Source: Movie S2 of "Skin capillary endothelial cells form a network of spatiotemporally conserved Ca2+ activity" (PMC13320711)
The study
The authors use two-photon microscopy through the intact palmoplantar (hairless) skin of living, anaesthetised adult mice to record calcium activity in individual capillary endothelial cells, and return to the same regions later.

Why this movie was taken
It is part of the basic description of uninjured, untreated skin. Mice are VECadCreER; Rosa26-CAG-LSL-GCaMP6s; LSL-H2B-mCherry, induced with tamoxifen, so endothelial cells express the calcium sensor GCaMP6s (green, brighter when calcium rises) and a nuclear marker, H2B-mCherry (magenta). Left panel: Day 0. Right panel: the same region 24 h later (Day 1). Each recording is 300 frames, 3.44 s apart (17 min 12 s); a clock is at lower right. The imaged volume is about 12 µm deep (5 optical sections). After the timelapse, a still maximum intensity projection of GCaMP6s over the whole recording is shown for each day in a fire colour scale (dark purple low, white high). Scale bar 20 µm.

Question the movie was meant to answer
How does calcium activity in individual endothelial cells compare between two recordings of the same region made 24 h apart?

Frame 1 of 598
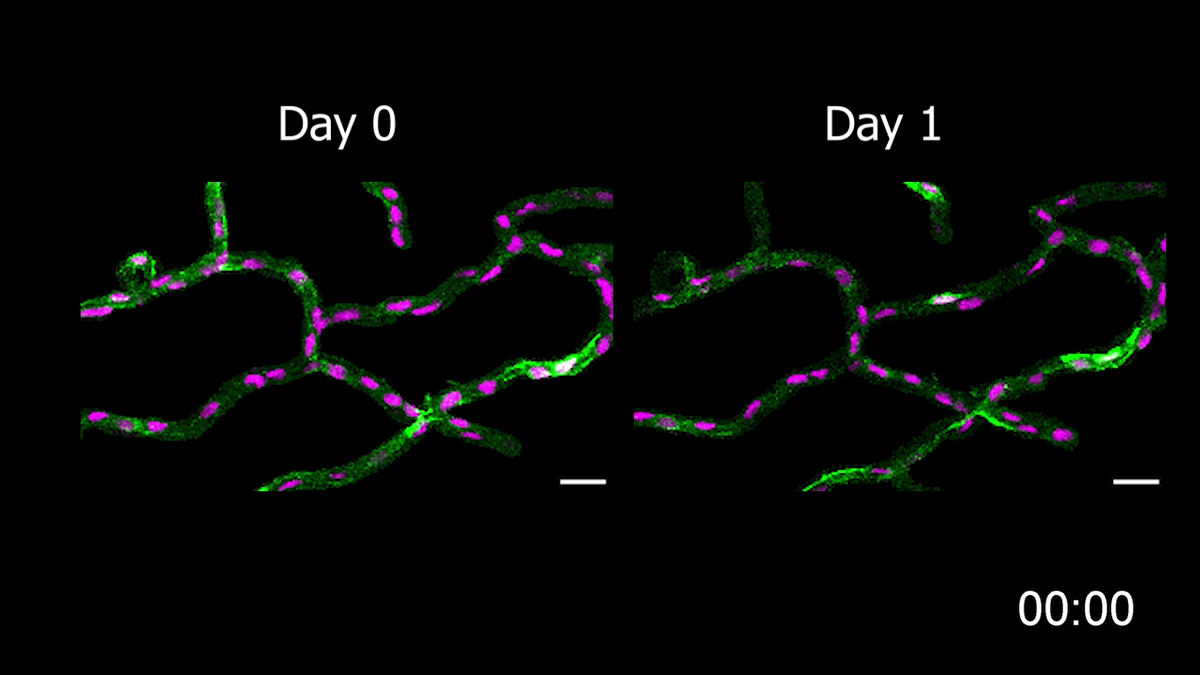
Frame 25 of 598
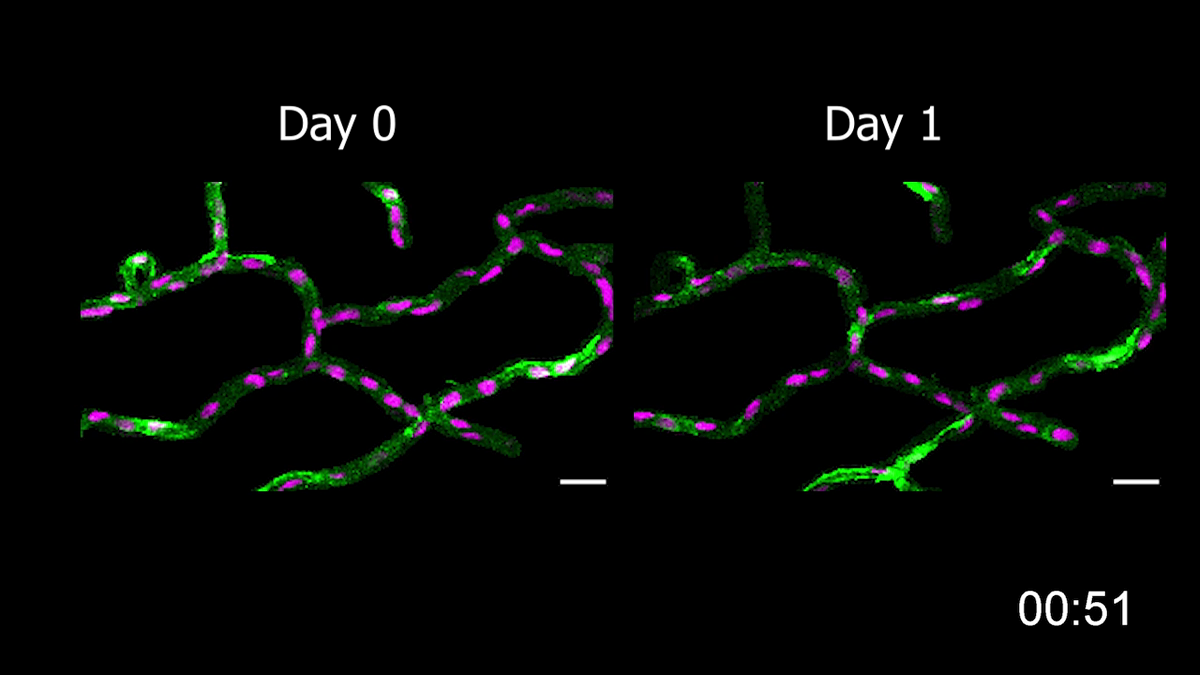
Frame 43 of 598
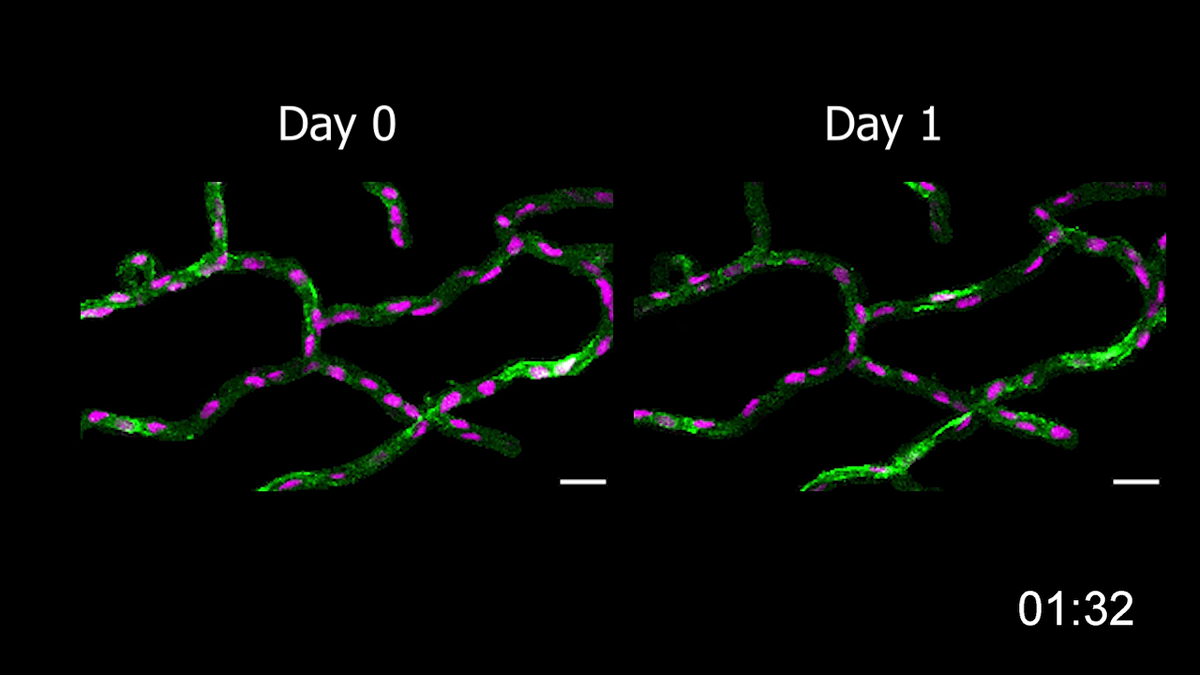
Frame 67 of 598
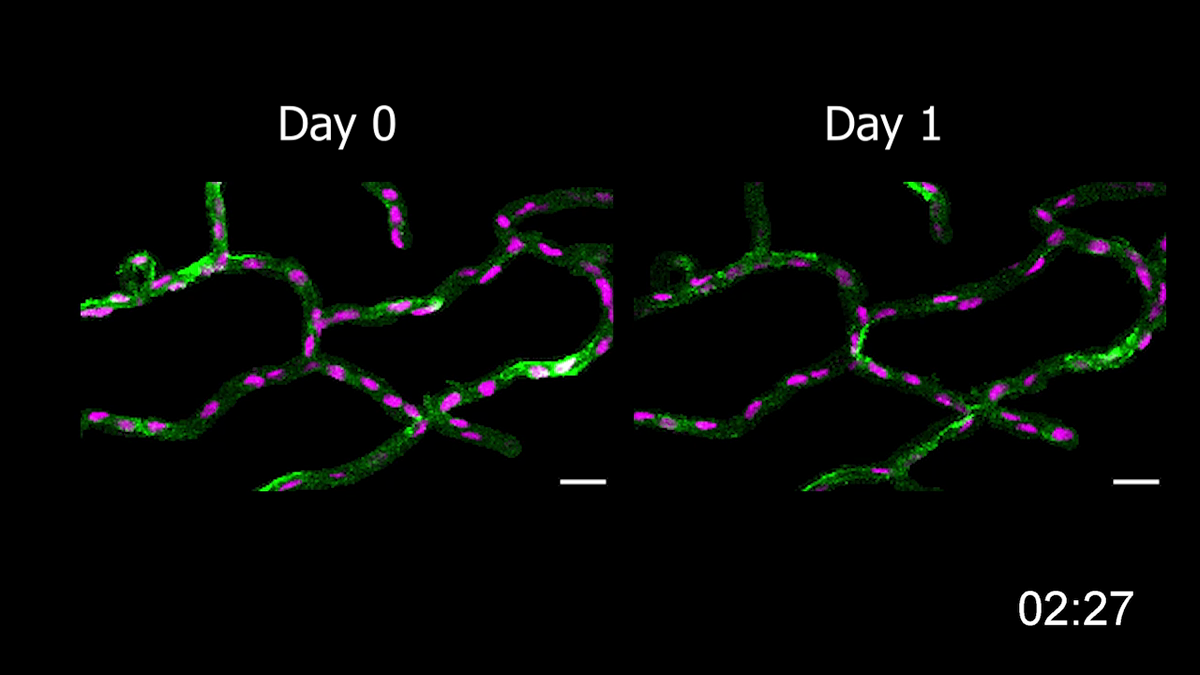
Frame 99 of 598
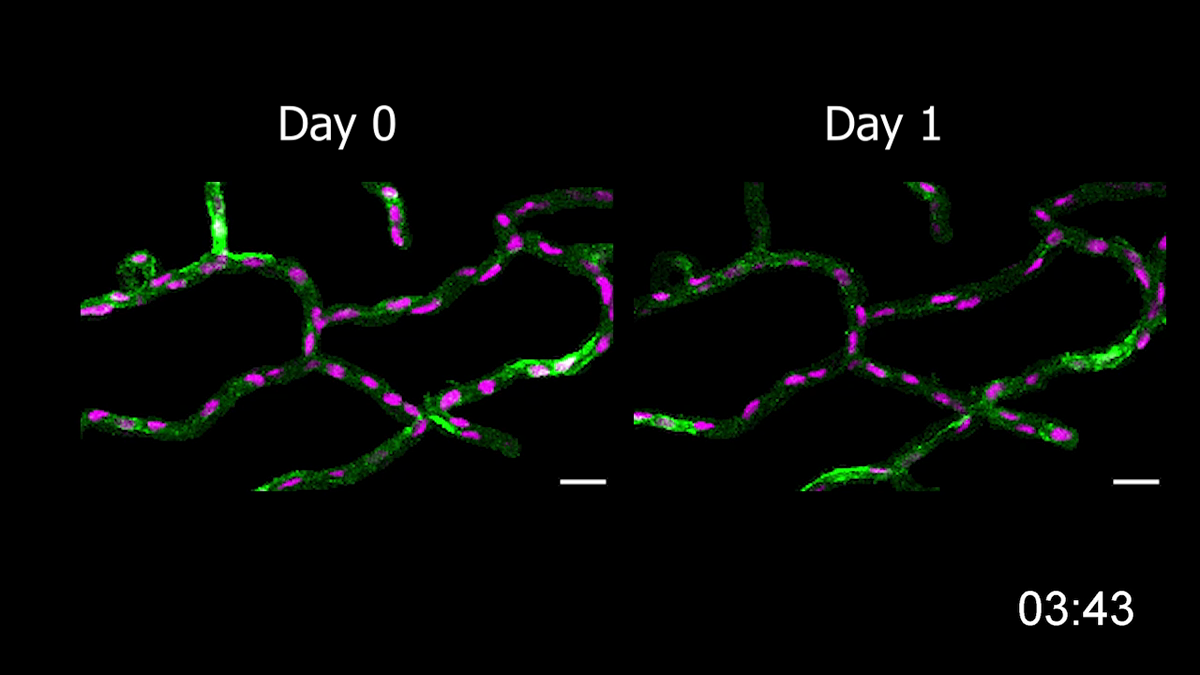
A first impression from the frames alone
A stretch of capillary wall keeps high calcium throughout both recordings, with slow trends in opposite directions. Seen: GCaMP6s is high here in essentially every sampled frame on both days, while neighbours flicker. My notes record a rise of about a fifth on Day 0 and a fall of about a third on Day 1. It saturates the projection scale on both days. Established: most cytosolic calcium signals are cleared within seconds to minutes, so a lasting plateau implies continuing entry or impaired clearance, or high sensor level. Inference: a stable cell state or lasting local input such as flow or a perivascular contact. In a companion recording from the same paper, connexin 43 loss gives sustained signal in about a third of the wall, so this could be a rare, locally uncoupled cell in normal tissue. Uneven sensor expression or aggregated sensor remains the main alternative.

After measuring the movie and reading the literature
One capillary cell stays bright on both days
In one normal mouse, a single capillary wall cell stayed brightly lit by a calcium sensor through two 17-minute recordings a day apart, but the movie cannot tell whether its calcium is high or it simply holds more sensor.

The cause of this brightness cannot be tested in these movies: there is one sensor colour, much of the signal is clipped, and sensor amount, flow, pericytes and Cx43 are not measured.

What is seen: the stretch is bright on both days, but it holds two cells that behave differently. The right-hand cell, B, is above the paper's persistence cutoff (170 of 255) in every frame on both days. The left-hand cell, A, passes it in 60% of Day 0 frames and 2% of Day 1 frames. So the claim that survives concerns 1 of 2 cells, in one field of one mouse, at two visits. Nothing is known about the hours between.

The same measurement found 0 such cells among about 281 other control nuclei in four movies, and 14 of 81 in one Cx43-deficient panel. Partial cases exist in controls, with up to 50% of frames above the cutoff, so B may be the end of a range. The movies are selected examples with unknown display scaling; this is not a rate.

The opposite slow trends are weak. On Day 0 the 16% rise comes from A and its left flank. On Day 1 the 17% fall goes with a 38-44% local loss of nuclear red, against a median loss of 17%. Focus loss is the likely reason, though the neighbours' green did not fall, which counts against it as the full cause.

Is it calcium? For: B's nucleus is bright relative to its surroundings, as in cells at event peak, and A changes within minutes. Against: B itself is flat, other bright control cells show the same nuclear ratio in their dim frames, and fold changes outside the clipped pixels look ordinary. Nuclear-filled sensor looks alike and is a known sign of sensor load in neurons. I put raised calcium at 45% and sensor content at 40%. An uncoupled cell is supported by resemblance only.

The source paper shows the segment bright in Fig. 1F and marks both nuclei active on both days in Fig. 1G. It calls persistent activity 'not detected in control mice' and in the same sentence gives 0.324% of active control cells. One cell among about 330 control nuclei fits that small figure (inference). What is left as new is small: a named example of normal tissue holds one cell that meets the paper's brightness rule on both days, and that rule cannot tell calcium from sensor amount. The unclipped raw stack with a calcium-insensitive reference would settle it.

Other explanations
1. More sensor, or nuclear-filled sensor, in B (about 40%). For: flat, bright, nucleus-bright, same cell on both days; outside clipped patches the fold changes in the segment (1.6-2.6) are similar to elsewhere (2.1-2.6), as a brighter copy of ordinary dynamics would give. PMC5904127 treats nuclear filling as a sign of sensor load in neurons. Against: A's large changes. Not excluded. 
2. Stacked walls and nuclei in a 12 um maximum projection, plus display gain (about 10%). For: red in A and B is a third of Day 0 on Day 1, so depth differs. Against: B stays above 170 despite that; other curved stretches are not bright. 
3. Local lack of Cx43 coupling (about 5%). Only resemblance to knockout cells supports it; untested. 
Trends: Day 1 fall mostly local focus loss or tilt (about 70%; against: neighbours' green did not fall). Day 0 rise a real change in A (about 60%; against: red fell there, so drift is possible).

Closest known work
Nearest: PMC13320711 (source, opened): persistent activity defined, 78.9% of persistent Cx43cKO cells retained after 14 days, 0.324% of active cells in control. Left as new: 1 identified control cell meeting the brightness rule on both days 24 h apart. PMC12393453 (preprint, opened): same wording. PMC5904127 (opened): nuclear-filled GCaMP and expression level in neurons; other cell type. PMC4836367 (opened): stable, repeatable differences in agonist sensitivity between arterial endothelial cells; evoked waves, not a plateau. PMC7935492 and PMC4720519: search summaries only, not opened.

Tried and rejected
Global bleaching: rest-of-vessel green is flat. First counts above 170 included scale bars and overlay; removed by position and constancy. Fold-change test of calcium against sensor amount: not decisive, leans to ordinary dynamics. Nuclear ratio: supportive but not specific, since other bright control cells score high in dim frames. Opposite trends as biology: not supported for Day 1. 'A stretch' as a unit: rejected, A and B differ. S7 after-treatment panels were counted (3 of 54 after DMSO, 0 of 56 after nifedipine) but cells were not tracked.

